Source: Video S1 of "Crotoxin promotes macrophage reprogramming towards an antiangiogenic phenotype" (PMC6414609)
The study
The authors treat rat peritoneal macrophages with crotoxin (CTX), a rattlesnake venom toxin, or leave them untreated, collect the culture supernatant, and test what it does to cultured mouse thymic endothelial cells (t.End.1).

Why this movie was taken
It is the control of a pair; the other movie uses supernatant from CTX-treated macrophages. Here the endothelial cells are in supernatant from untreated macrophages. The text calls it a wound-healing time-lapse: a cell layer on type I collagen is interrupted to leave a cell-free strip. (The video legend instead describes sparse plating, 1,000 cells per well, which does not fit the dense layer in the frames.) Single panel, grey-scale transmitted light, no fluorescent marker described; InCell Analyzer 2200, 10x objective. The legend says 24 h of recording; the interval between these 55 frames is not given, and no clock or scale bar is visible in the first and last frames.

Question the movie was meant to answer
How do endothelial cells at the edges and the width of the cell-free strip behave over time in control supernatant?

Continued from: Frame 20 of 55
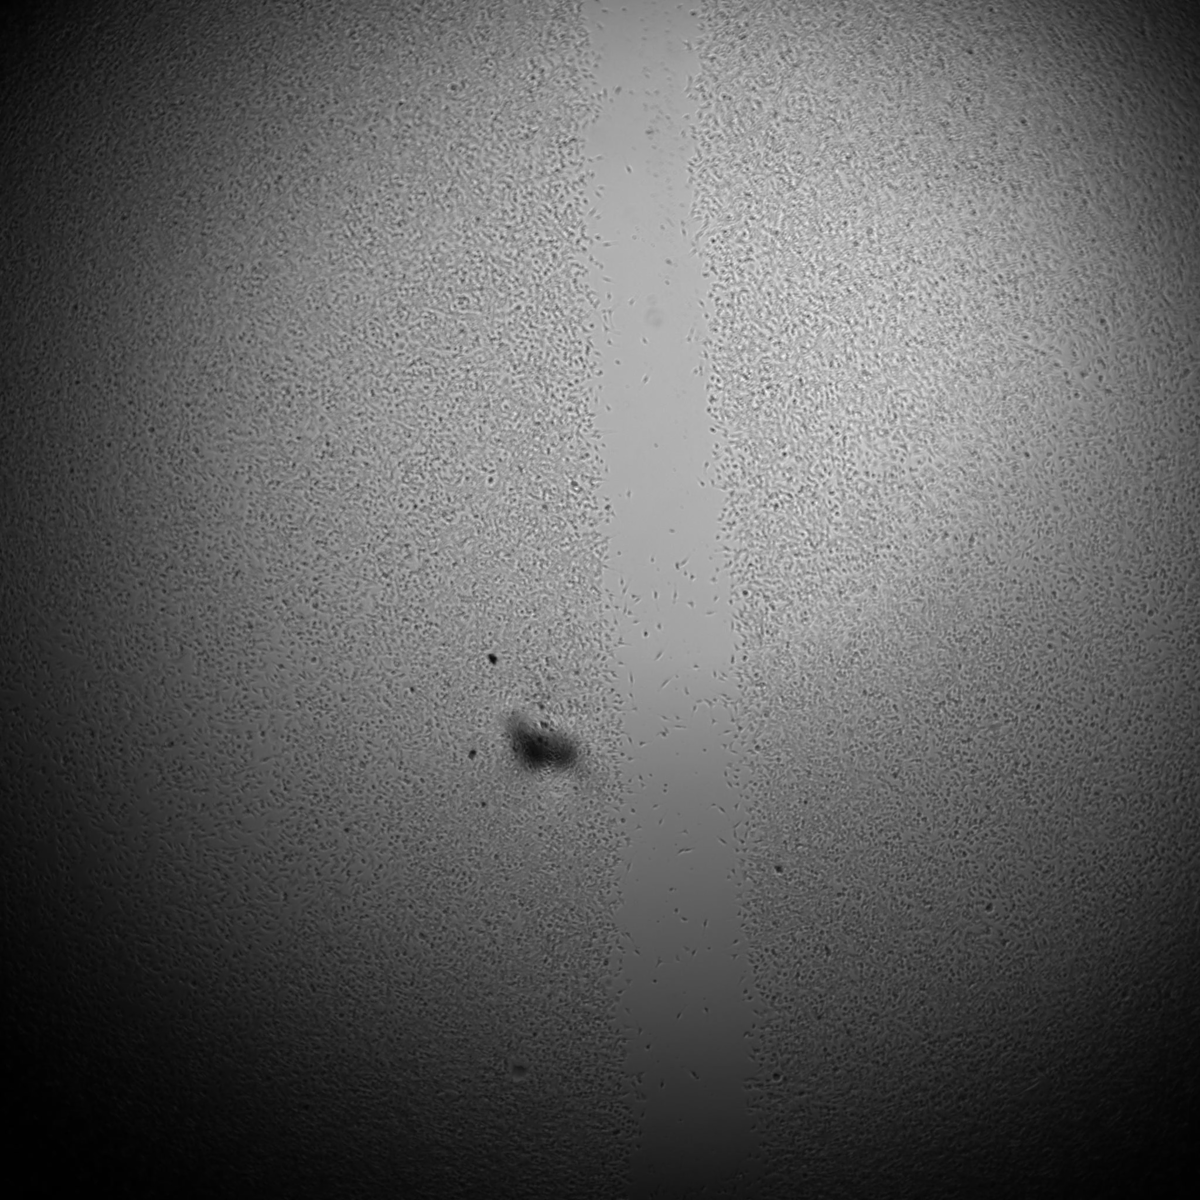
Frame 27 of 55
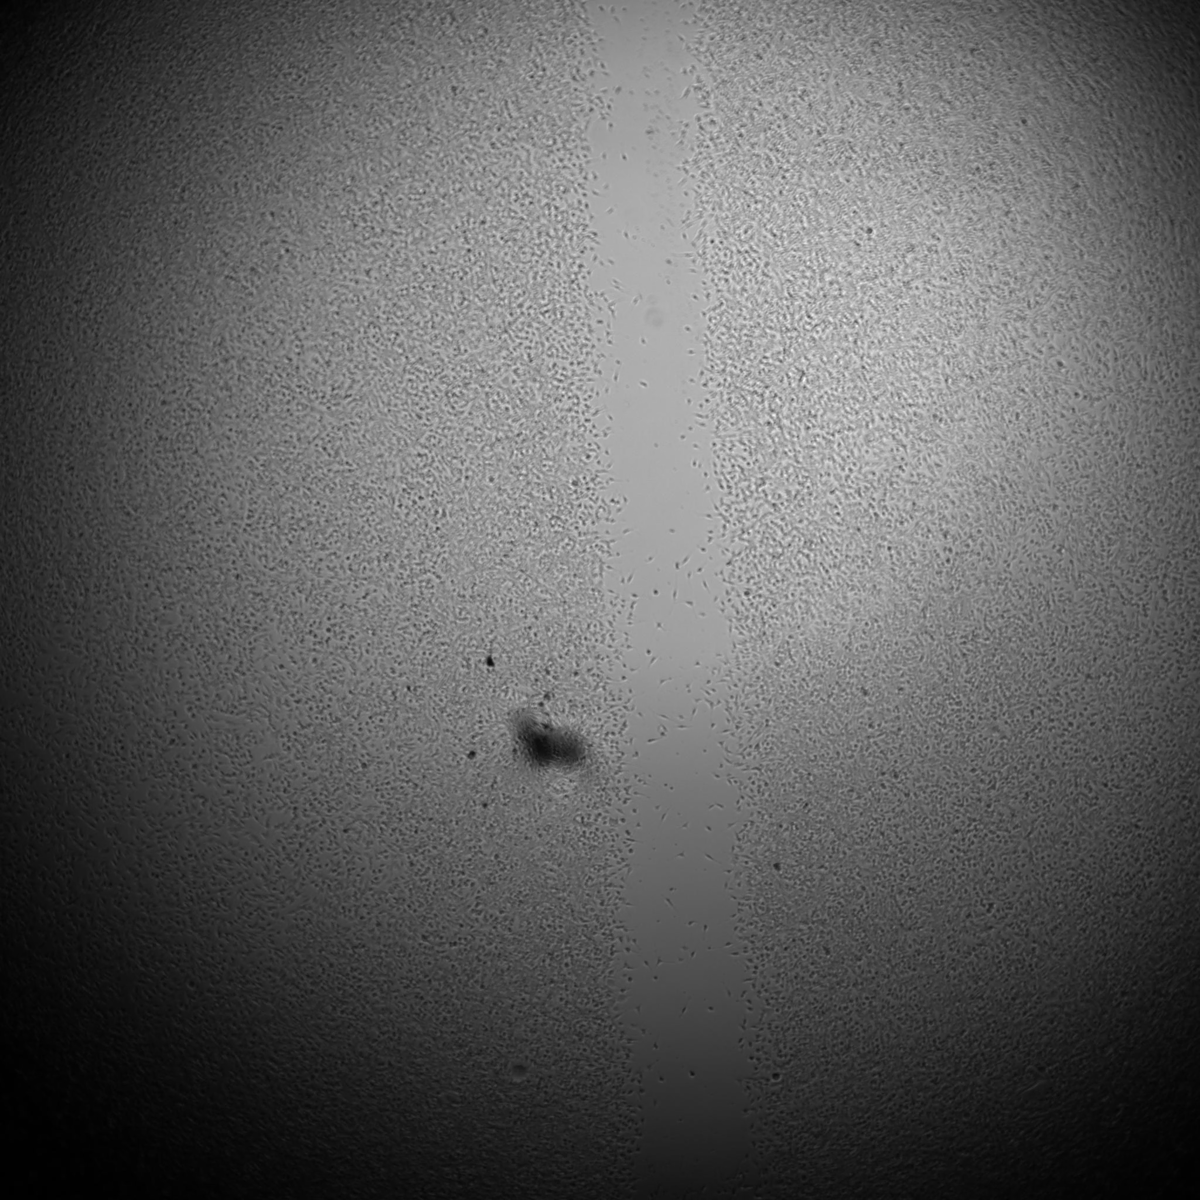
The endothelial cells keep invading singly, and the margin is loosening as it advances. Over about 3.1 h, if the 24 h are evenly divided, each front gains roughly a cell length and the strip loses about an eighth of its remaining width, at no obviously changing pace. Front cells are scattered over a wider border with more bare collagen between them. Several have a compact body with a long, thin process, probably a stretched protrusion or a rear slow to release its adhesions. This dispersal argues further against a junction-coupled sheet.

Some strip cells round up, and rounding here has more than one meaning. One lone spindle rounds and then stretches into a short, thick bar, as an endothelial cell does when it divides, though two separate daughters are not yet resolved. A second spindle has rounded and stays so, possibly also entering mitosis. By contrast, a compact cell has respread into a star shape, so its rounding was reversible. The dark, compact cell noted earlier stays whole for this whole interval while creeping a few body widths toward a spindle; poor adhesion looks likelier than mitosis, since mitotic rounding usually lasts about an hour. Across the strip as a whole, no bridge has formed.

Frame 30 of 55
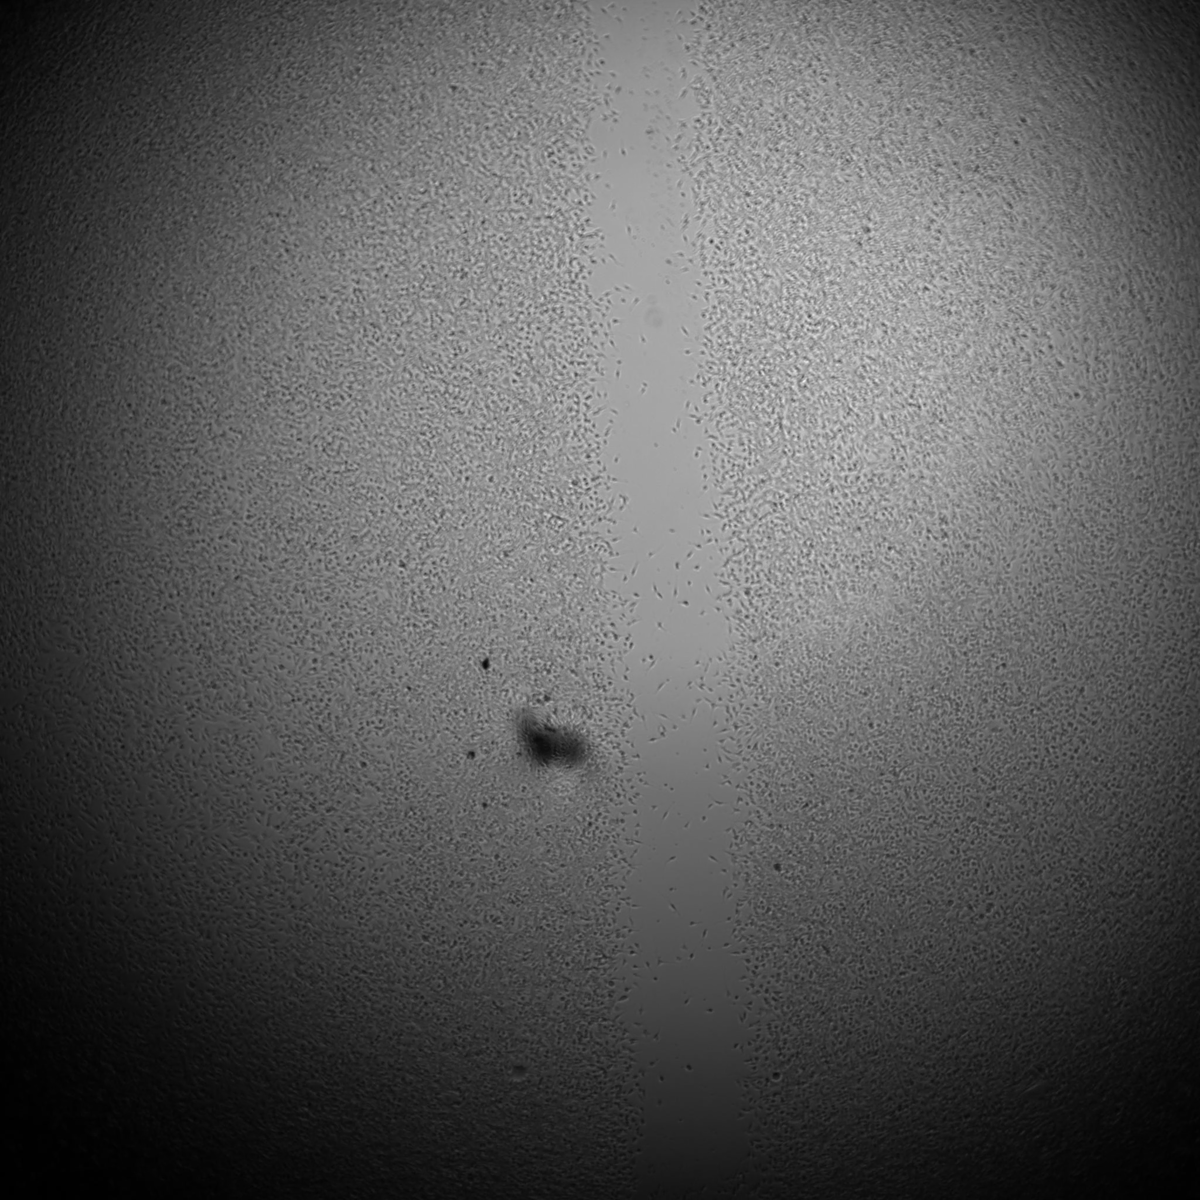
The endothelial cells are now dividing within and beside the strip as well as moving into it. A lone strip cell that had rounded up from a spindle lengthens and becomes two slender bodies joined end to end, which is cytokinesis. The other cell, which had already stretched into a bar, now also appears as two small bodies. At the margin a third cell rounds up, becomes lobed and gives two bodies side by side. Closure therefore includes new cells as well as migrating ones, although these few divisions cannot give their share.

Over about 80 min, if the 24 h are evenly divided, the strip loses about 6% of its remaining width, in step with the earlier pace. The margin cells keep rearranging as separate pointed cells with bare collagen between them, so coupling between neighbours still looks weak.

The compact, dark cell near the earlier angular one has not divided: the small body now beside it is a neighbour that crawled out from the margin. The star-shaped cell and the round pair stay nearly in place.

The large clump creeps toward the strip while a small dark one shifts away, which still argues against coherent flow of the layer.

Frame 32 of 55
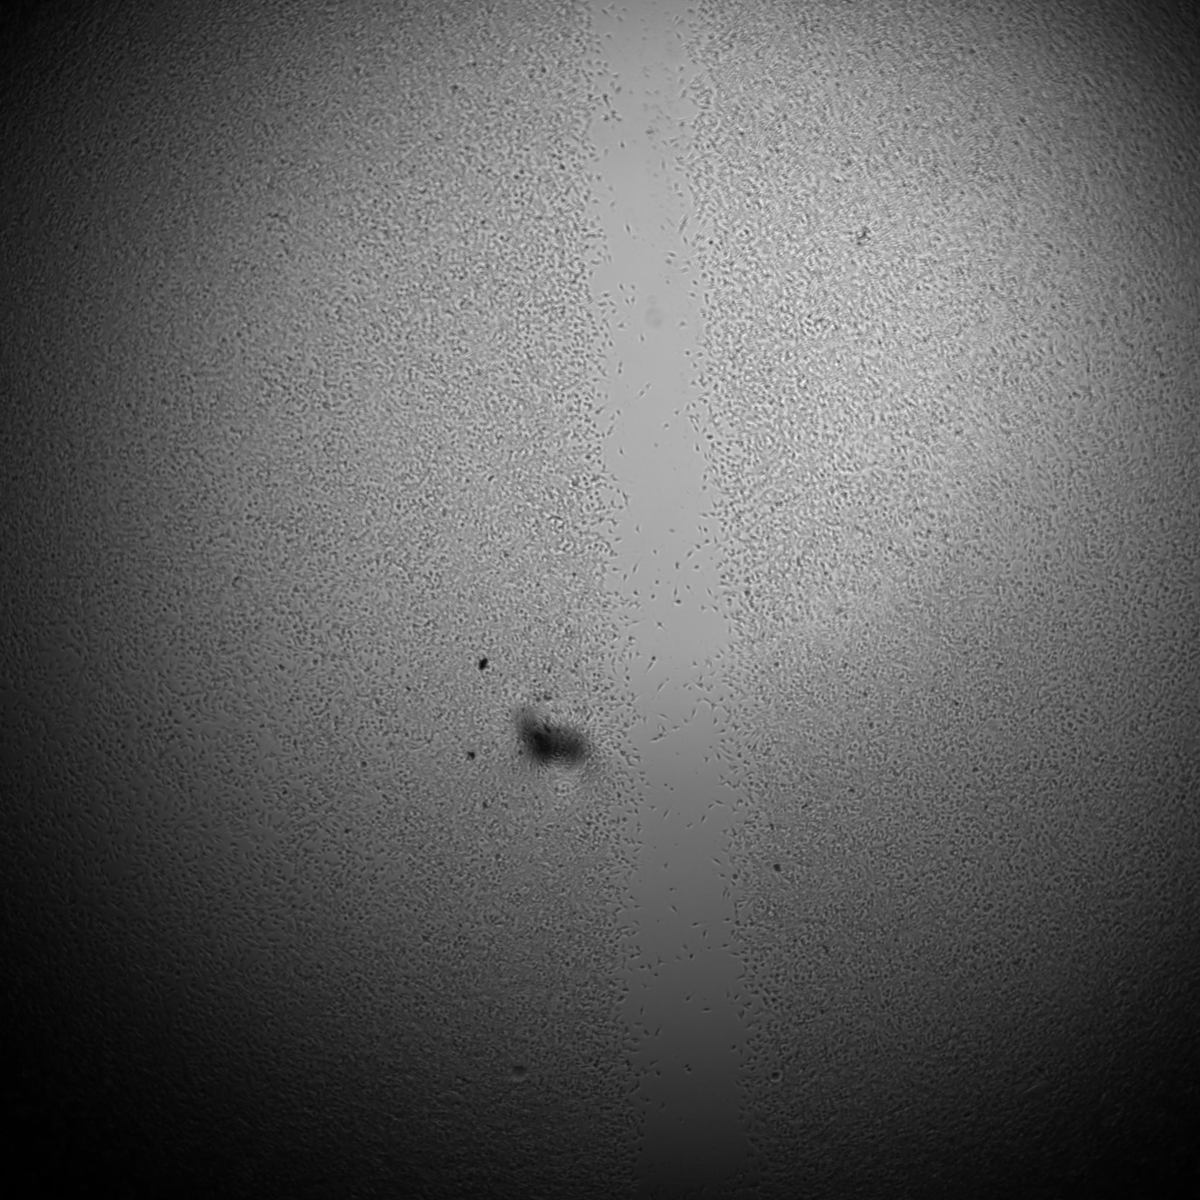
The endothelial daughter cells are separating from their divisions while both fronts creep on. The two slender bodies have rounded into a pair of compact cells that flank the place where their mother lay, and they have already moved about two body widths apart. The other new pair in the strip also draws apart along a common line. Daughters thus regain some motility within about an hour of division and spread into bare collagen. Over about 53 min, if the 24 h are evenly divided, the strip narrows by only about 3%, and the margin cells remain separate and pointed.

The compact, dark cell has come into contact with the spindle beside it, so the two look like one elongated body with a dark, rounded end. Both bodies remain distinguishable and no daughters appear there. The small neighbour that had visited them has moved back toward the margin. The star-shaped cell, a long spindle and the round pair hardly move, probably because their adhesions or competing protrusions hold them.

A dark cluster has become distinct on the opposite population and persists; it may be settled debris or detached cells.

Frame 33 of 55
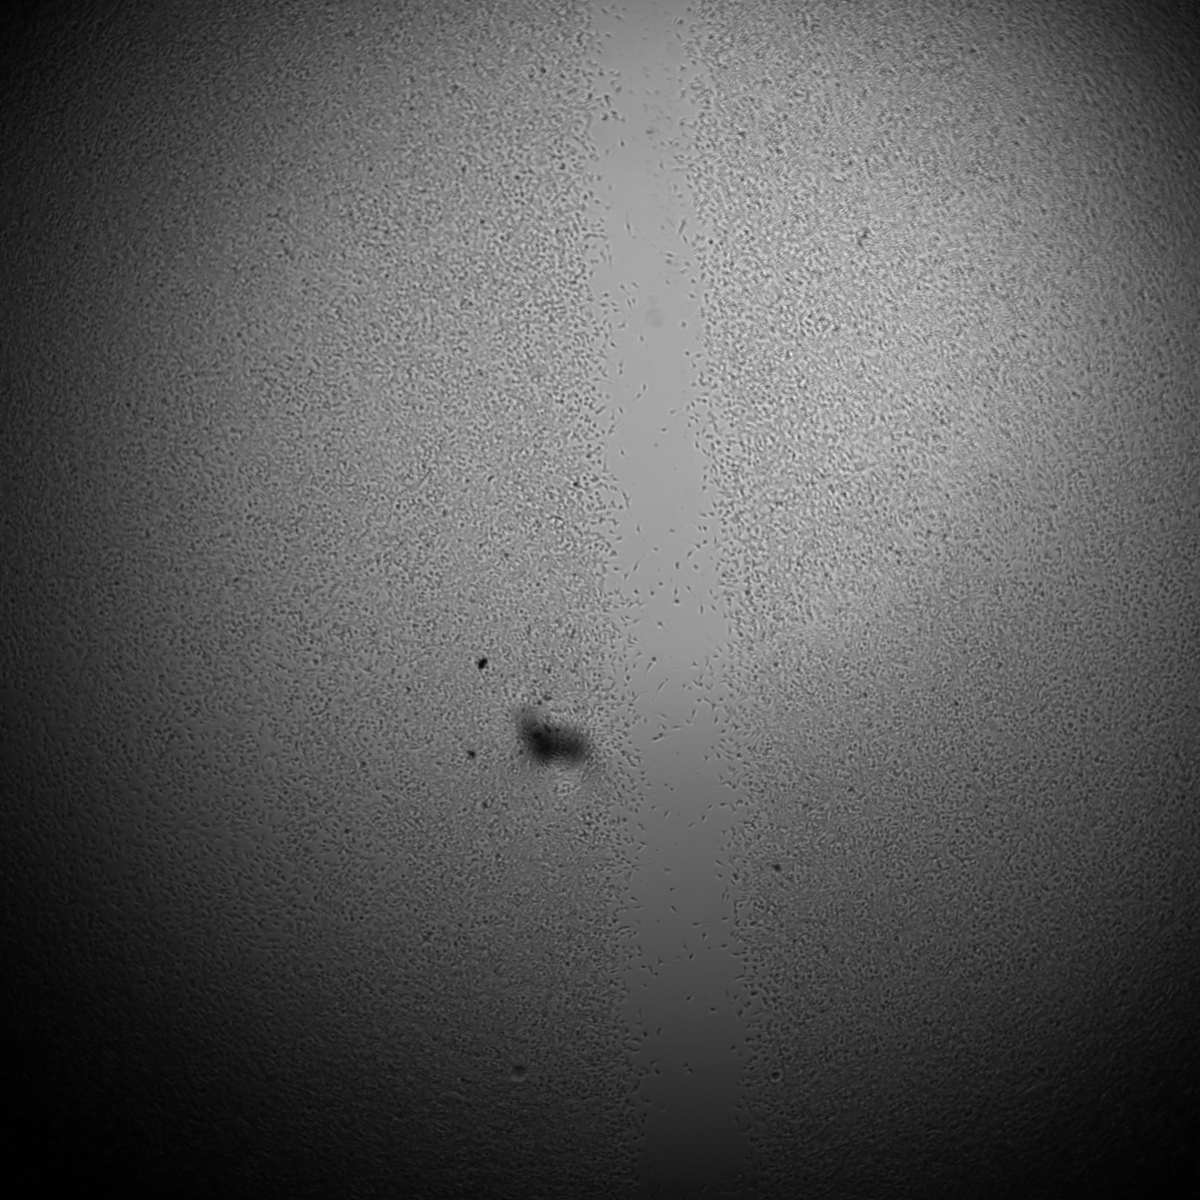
The endothelial cells keep probing the collagen, and over this single interval (about 27 min if the 24 h are evenly divided) the strip narrows by less than 2%. A few edge cells have lengthened toward the free space, while their neighbours barely move. Protrusion therefore still seems to be decided cell by cell, and much of it probably retracts before the cell body follows.

In the strip, the compact, dark cell remains in contact with its spindle neighbour, two cells touching without either dividing. The two daughters of the recent division stay apart as compact bodies, while the other new pair separates further. The star-shaped cell and the round pair stay put. This is too brief to show a slowdown: at the earlier pace, one interval would bring only a small fraction of a cell length.

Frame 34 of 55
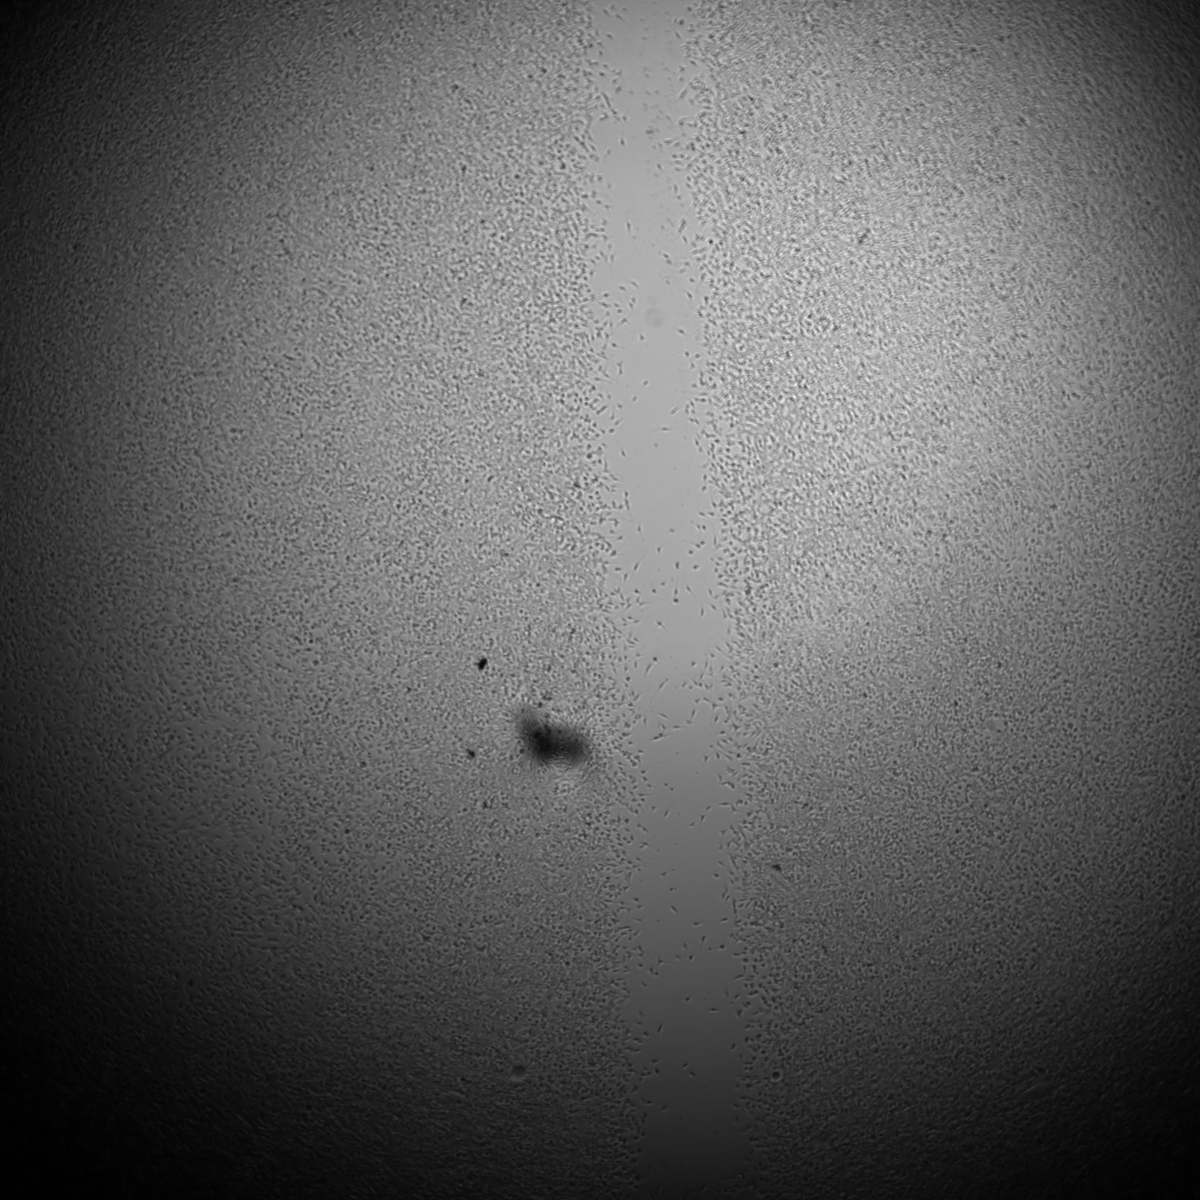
The endothelial cells are still extending and withdrawing processes, and the fronts gain only a trace: over this one interval (about 27 min if the 24 h are evenly divided) the strip loses 2 to 3% of its remaining width and stays open along its length. The edge cell near the lower end of the close-up margin, which had lengthened toward the free space, now looks shorter with its body hardly moved. That fits the earlier guess that many protrusions retract, probably because their new adhesions do not mature enough to bear traction.

In the strip, a small cluster near the opposite margin has turned from lying across the gap to lying more obliquely, so these cells reorient without keeping a heading toward free space. The dark, rounded cell and the spindle in contact with it persist, the spindle changes the shape of its processes, and the star-shaped cell and round pair stay in place. No new division is evident in these cells, and one interval cannot separate a slowdown from the slow pace already seen.

